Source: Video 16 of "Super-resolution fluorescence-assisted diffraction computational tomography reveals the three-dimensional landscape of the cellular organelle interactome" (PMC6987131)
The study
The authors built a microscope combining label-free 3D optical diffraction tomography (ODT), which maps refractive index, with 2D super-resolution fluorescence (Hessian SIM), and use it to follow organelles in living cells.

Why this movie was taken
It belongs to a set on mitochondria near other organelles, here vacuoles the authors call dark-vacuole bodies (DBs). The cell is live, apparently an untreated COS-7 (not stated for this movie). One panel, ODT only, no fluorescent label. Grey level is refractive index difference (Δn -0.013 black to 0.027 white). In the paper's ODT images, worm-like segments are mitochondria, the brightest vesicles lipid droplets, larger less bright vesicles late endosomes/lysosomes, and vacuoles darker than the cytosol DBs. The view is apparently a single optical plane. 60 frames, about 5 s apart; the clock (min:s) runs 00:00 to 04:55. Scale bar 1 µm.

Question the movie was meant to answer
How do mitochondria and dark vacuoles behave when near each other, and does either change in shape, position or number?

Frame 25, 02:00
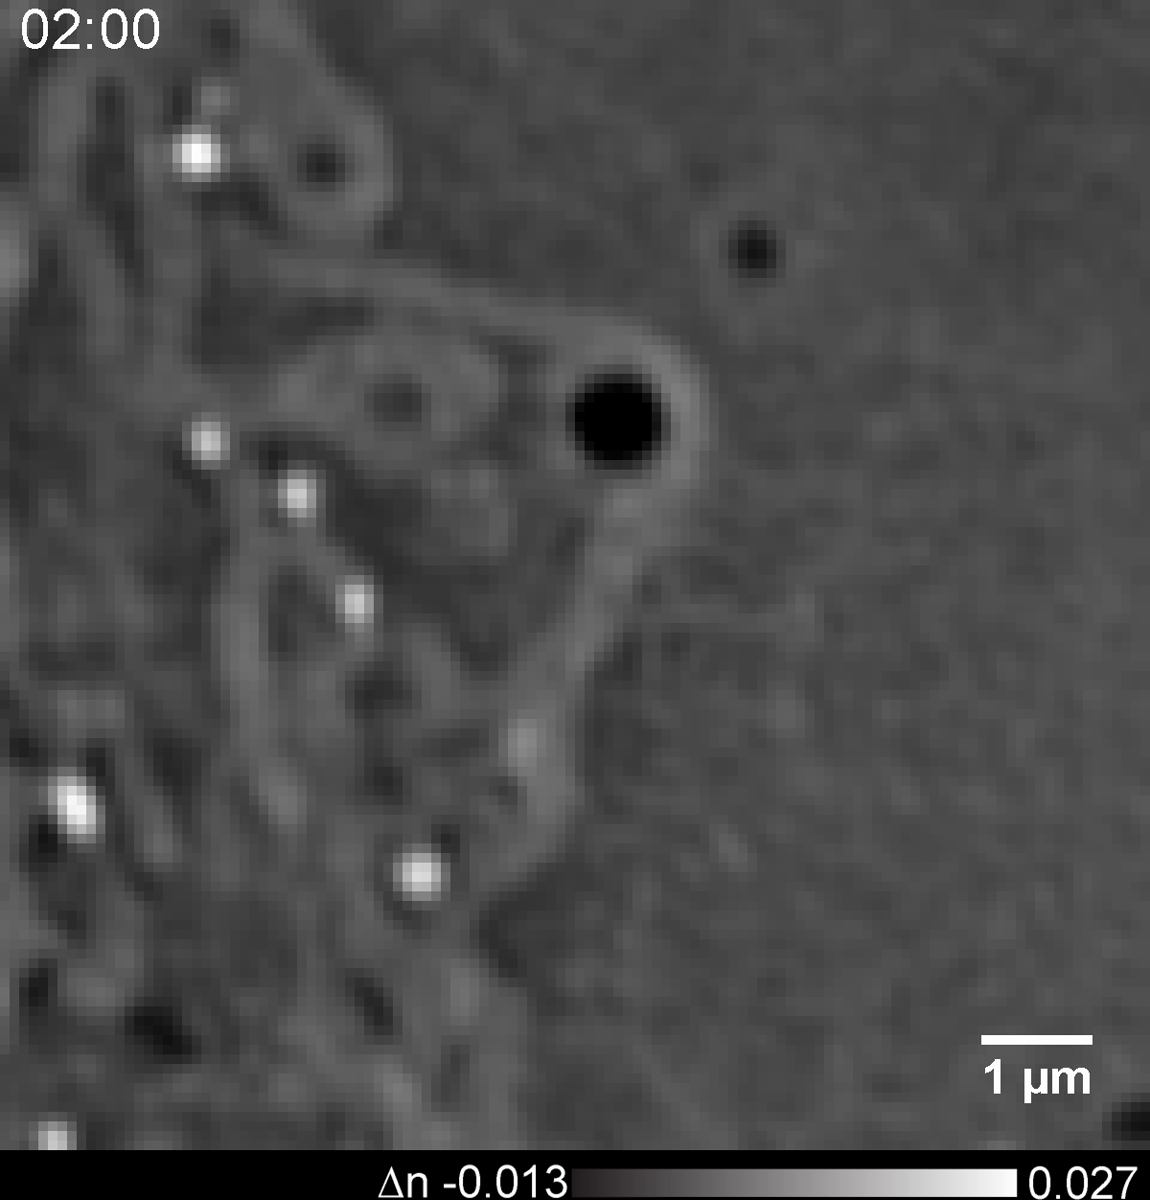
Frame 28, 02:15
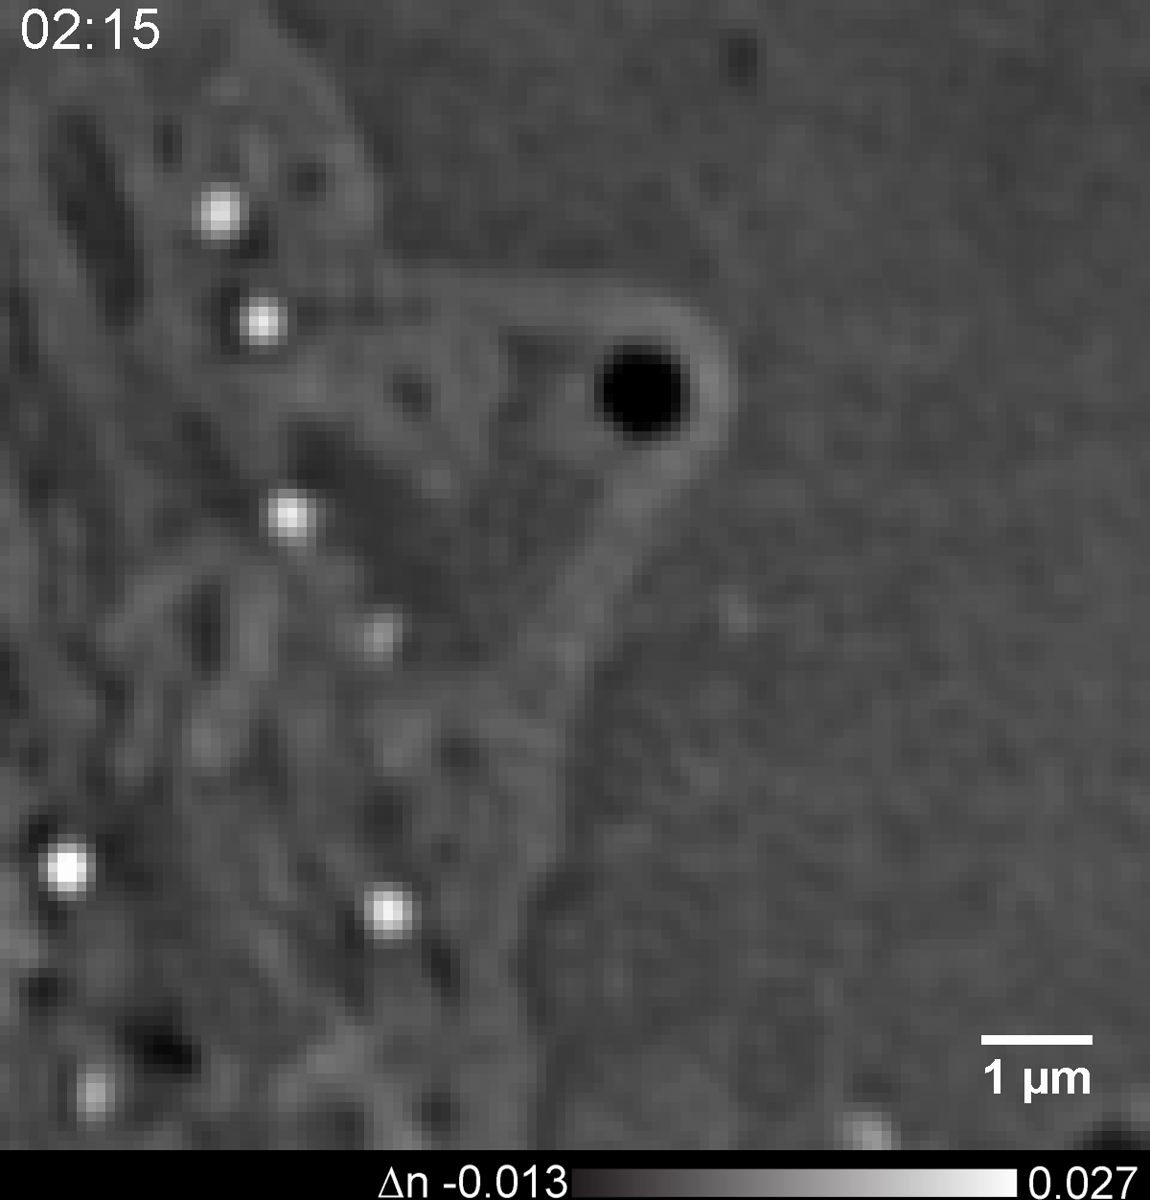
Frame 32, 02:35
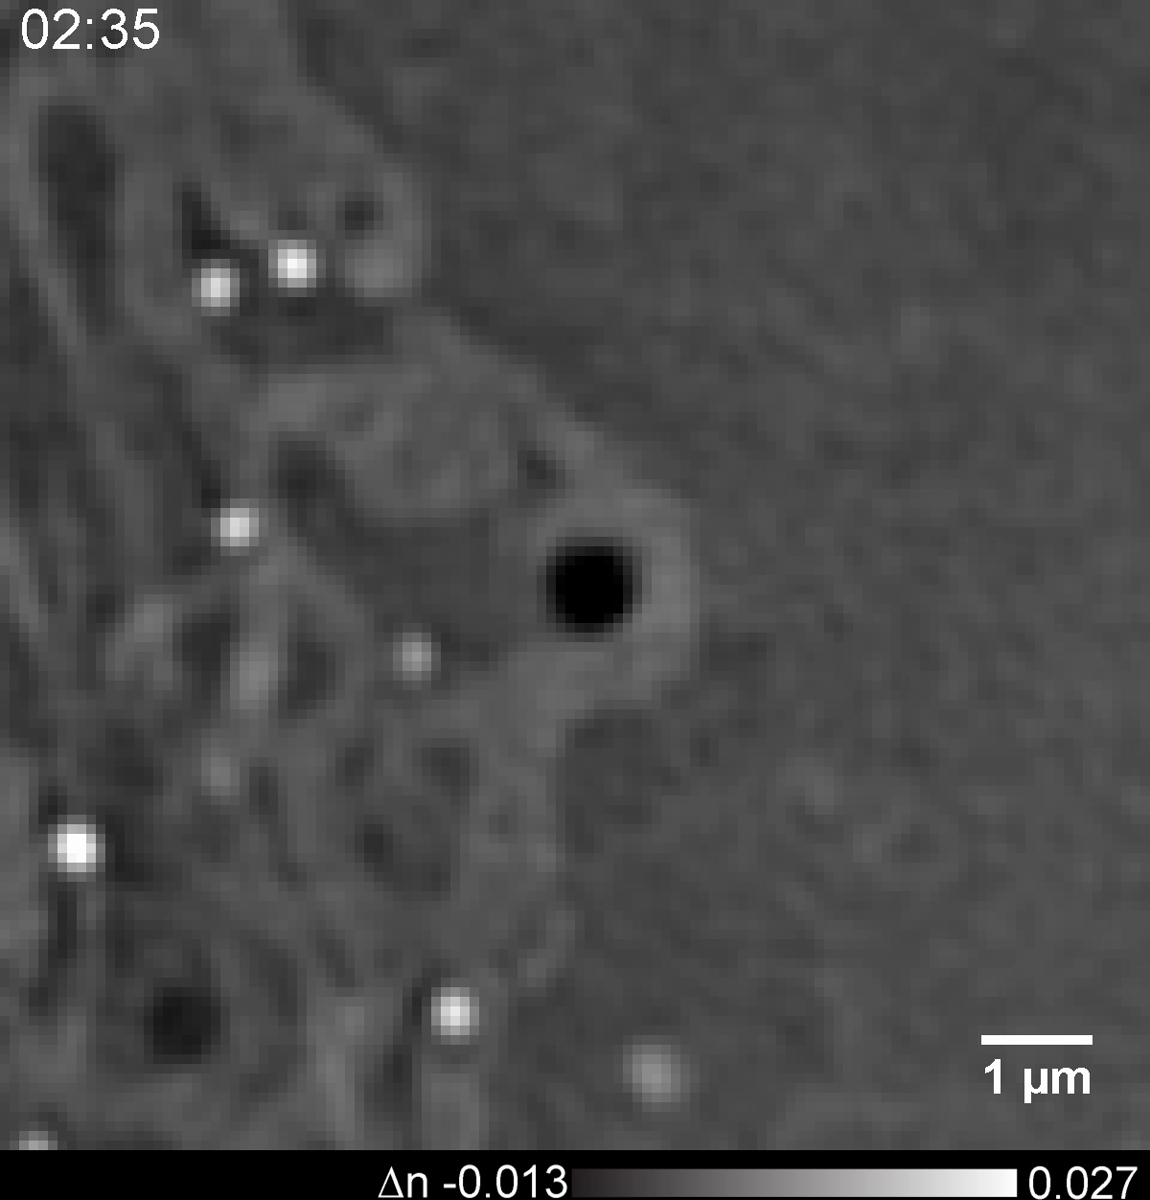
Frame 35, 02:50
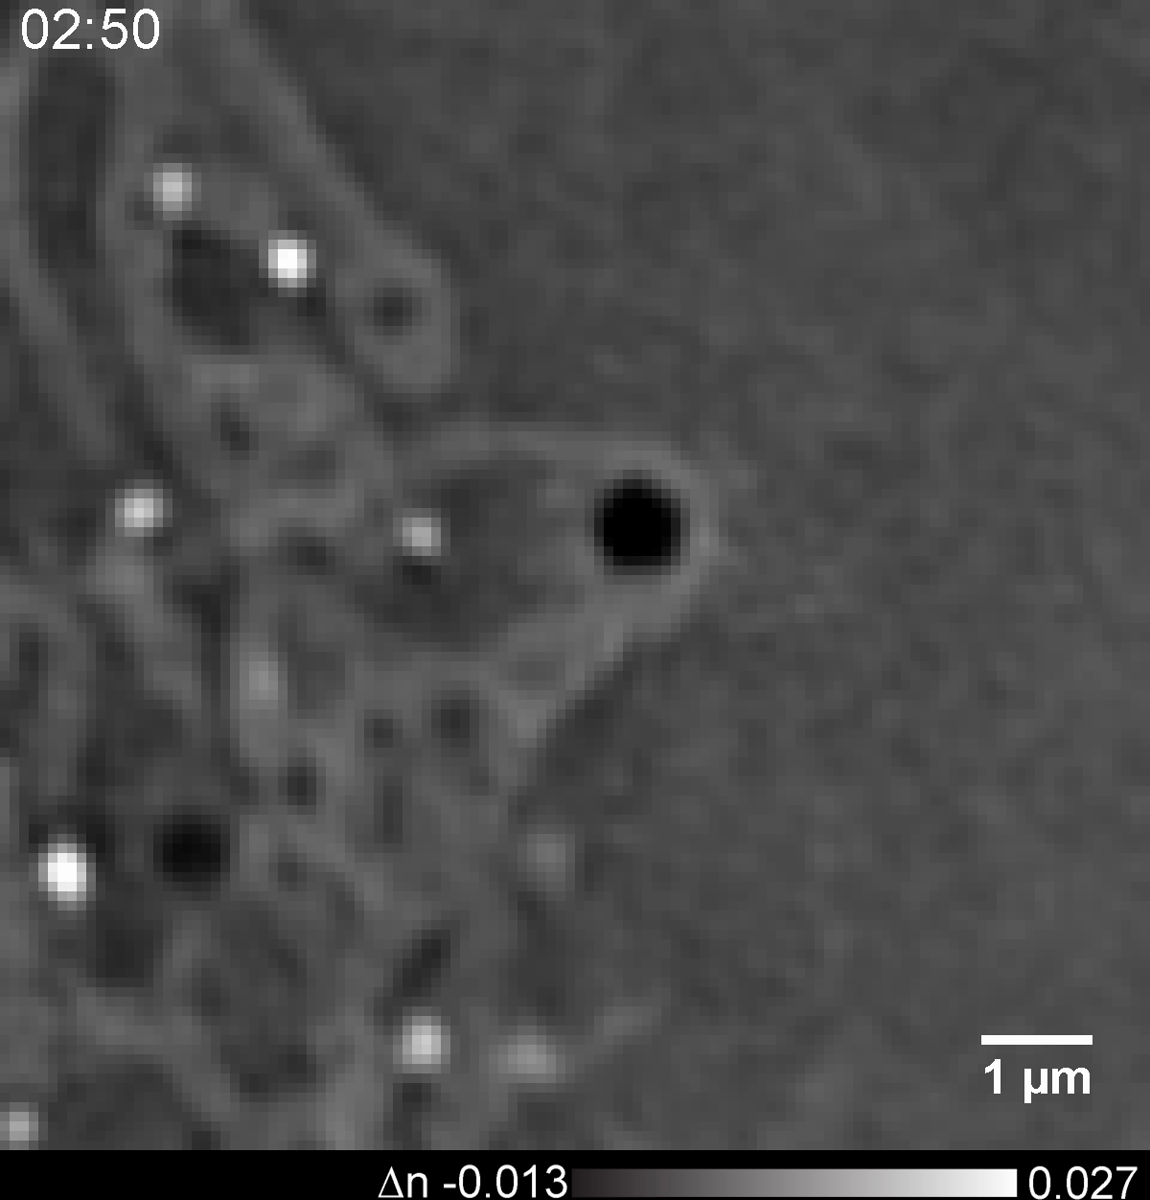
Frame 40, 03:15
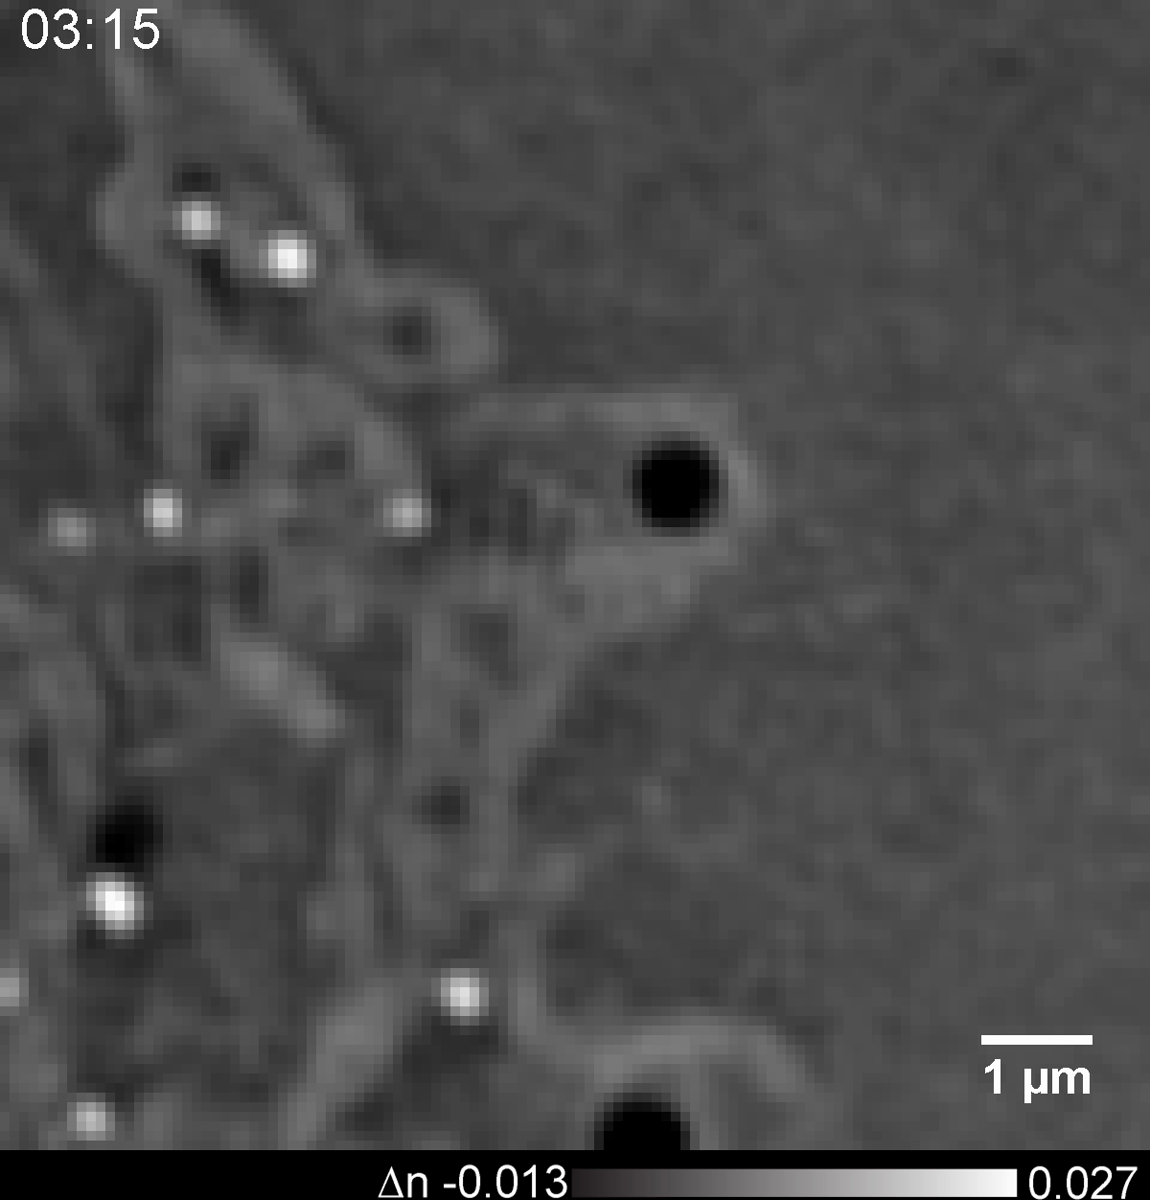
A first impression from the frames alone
The mitochondrial bend follows the vacuole outward and back, then lets it slip. From 02:00 to 02:50 the bend changes from arch to hook to taut tent. It keeps a narrow spacing to the vacuole through outward, sideways and inward moves, including the retreats at 02:20 and 02:40. At 03:55 the vacuole moves inward about 0.9 µm while the outer bend stays almost in place, and at 04:15 it slides past the mitochondrial tip. Following a retreat is not expected from one-way pushing on a slack tubule. Letting go later is not expected from a permanent tether. A contact that forms and releases, an elastic tubule under tension, or a shared microtubule track could each explain it. Co-movement is seen; the cause is inference.

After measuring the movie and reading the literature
Mitochondrion follows a vacuole, even after its loop opens
In one cell, a mitochondrial loop keeps close to a moving vacuole as it advances and retreats, and after the loop appears to open, the loose mitochondrial end still follows the vacuole until the film stops.

All counts are from one vacuole and one mitochondrion in one cell. Cause is untested: there is no force, membrane marker, depth or microtubule data, and the same measurement did not discriminate in Video 14.

A large dark vacuole sits in a bend of mitochondrion at the edge of the network. The first reader said the bend follows it out and back, then lets it slip. Following is real. Letting go is not quite what happens.

From frame 14 to 44 the outer edge lies 0.93 ± 0.07 µm from the vacuole centre; mismatching by one frame at least doubles the spread. Wall brightness around the vacuole agrees for three walls. When the vacuole steps at least 0.20 µm away from a wall, that wall follows in 10 of 11 steps; the lower wall fails once, at frame 43. The edge 2.3 µm away does not share the motion. The retreat claimed at 02:40 is an outward step.

These retreats alone do not need adhesion. In a closed loop, leaving one wall is often pushing on the joined opposite wall, and a stretched tubule recoils.

By 03:40 the arc around the vacuole is broken: its weakest point falls from 12-27 to 0-7 grey levels. Only then does the vacuole shift 0.85 µm inward. This fits the paper, which cites this movie for contact causing fission and shows a similar opening in Fig. 4g. A single plane cannot prove a true cut.

After opening, the loose limb stays by the vacuole in 14 of 14 frames and follows in 5 of 5 steps away from it. In frames 58-60 its tip extends outward behind the vacuole, with no wall beyond. Enclosure cannot explain that. A contact that slides but holds is the best account, about even odds. A shared track remains possible, and elastic enclosure may still account for the earlier stage.

In the other movies, by eye, mitochondria bend at vacuoles and straighten afterwards in 2 of 4 inspected; none shows a free end following.

The nearest opened paper is the source itself. It reports shape change, carrying, fission, and a 61 s contact time constant. Bacterial collisions and tension are known to drive mitochondrial fission. Left as new are the measured following on retreat and the end that follows after the loop opens. It is a modest case, worth repeating in 3D with membrane and microtubule labels.

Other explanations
1. Enclosure plus elastic recoil, no adhesion: about 25% as the whole account. For: before opening, every retreat from one wall can be a push on the joined wall; arms look straight in frames 35-40; bends relax in Videos 14 and 15. Against: 5 of 5 free-limb retreats followed after opening.
2. Shared microtubule track or local flow: about 20%. For: the tip extends outward with the vacuole in frames 58-60, as two cargoes on a track could. Against: motion is two-dimensional and reverses; the edge 2.3 µm away does not follow. Cannot be tested without microtubules.
3. Optical rim or different depths: about 5%. For: single plane; apparent vacuole area falls from about 6200 to 3600 px, so it may change depth. Against: the upper sector falls from 19-27 to 1-11 levels after opening with the vacuole still there.

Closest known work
PMC6987131 (opened): nearest. Same movie; already names shape change, carrying and fission by DBs. Left as new: measured following on retreats, and the loose end following after the loop opens.
PMC5679753 (opened, passages): bacteria push mitochondrial tubules aside and trigger DRP1-dependent fission; different pusher, no retreat following in passages read.
PMC10998583 (opened, passages): tensile force, including from hitchhiked organelles, draws out mitochondrial tubules that retract or divide; tail-like tubules and ring closure, not a loop opening around a vacuole.
PMC8429648 and PMC7985376 (not opened; abstracts): lysosomes at division sites; regulated lysosome untethering.
PMC11318672 (not opened; abstract): mitochondria hitchhike on tubular ER.

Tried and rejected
The upper-wall test in a check (r = 1.00) was circular: the wall was set by a disc painted over the vacuole. Limb distances there (0.47-0.58 µm) are bounded by the same disc. The horizontal edge in a check is meaningless after frame 45. The Video 14 brightness test failed to discriminate because mitochondria crowd the vacuole in every frame; its visible bending is not used as measured support. My first reading, release by loop opening with no adhesion needed, was lowered after the free limb followed in 5 of 5 retreats. Matching the movie directly to Fig. 4g failed: different layout.

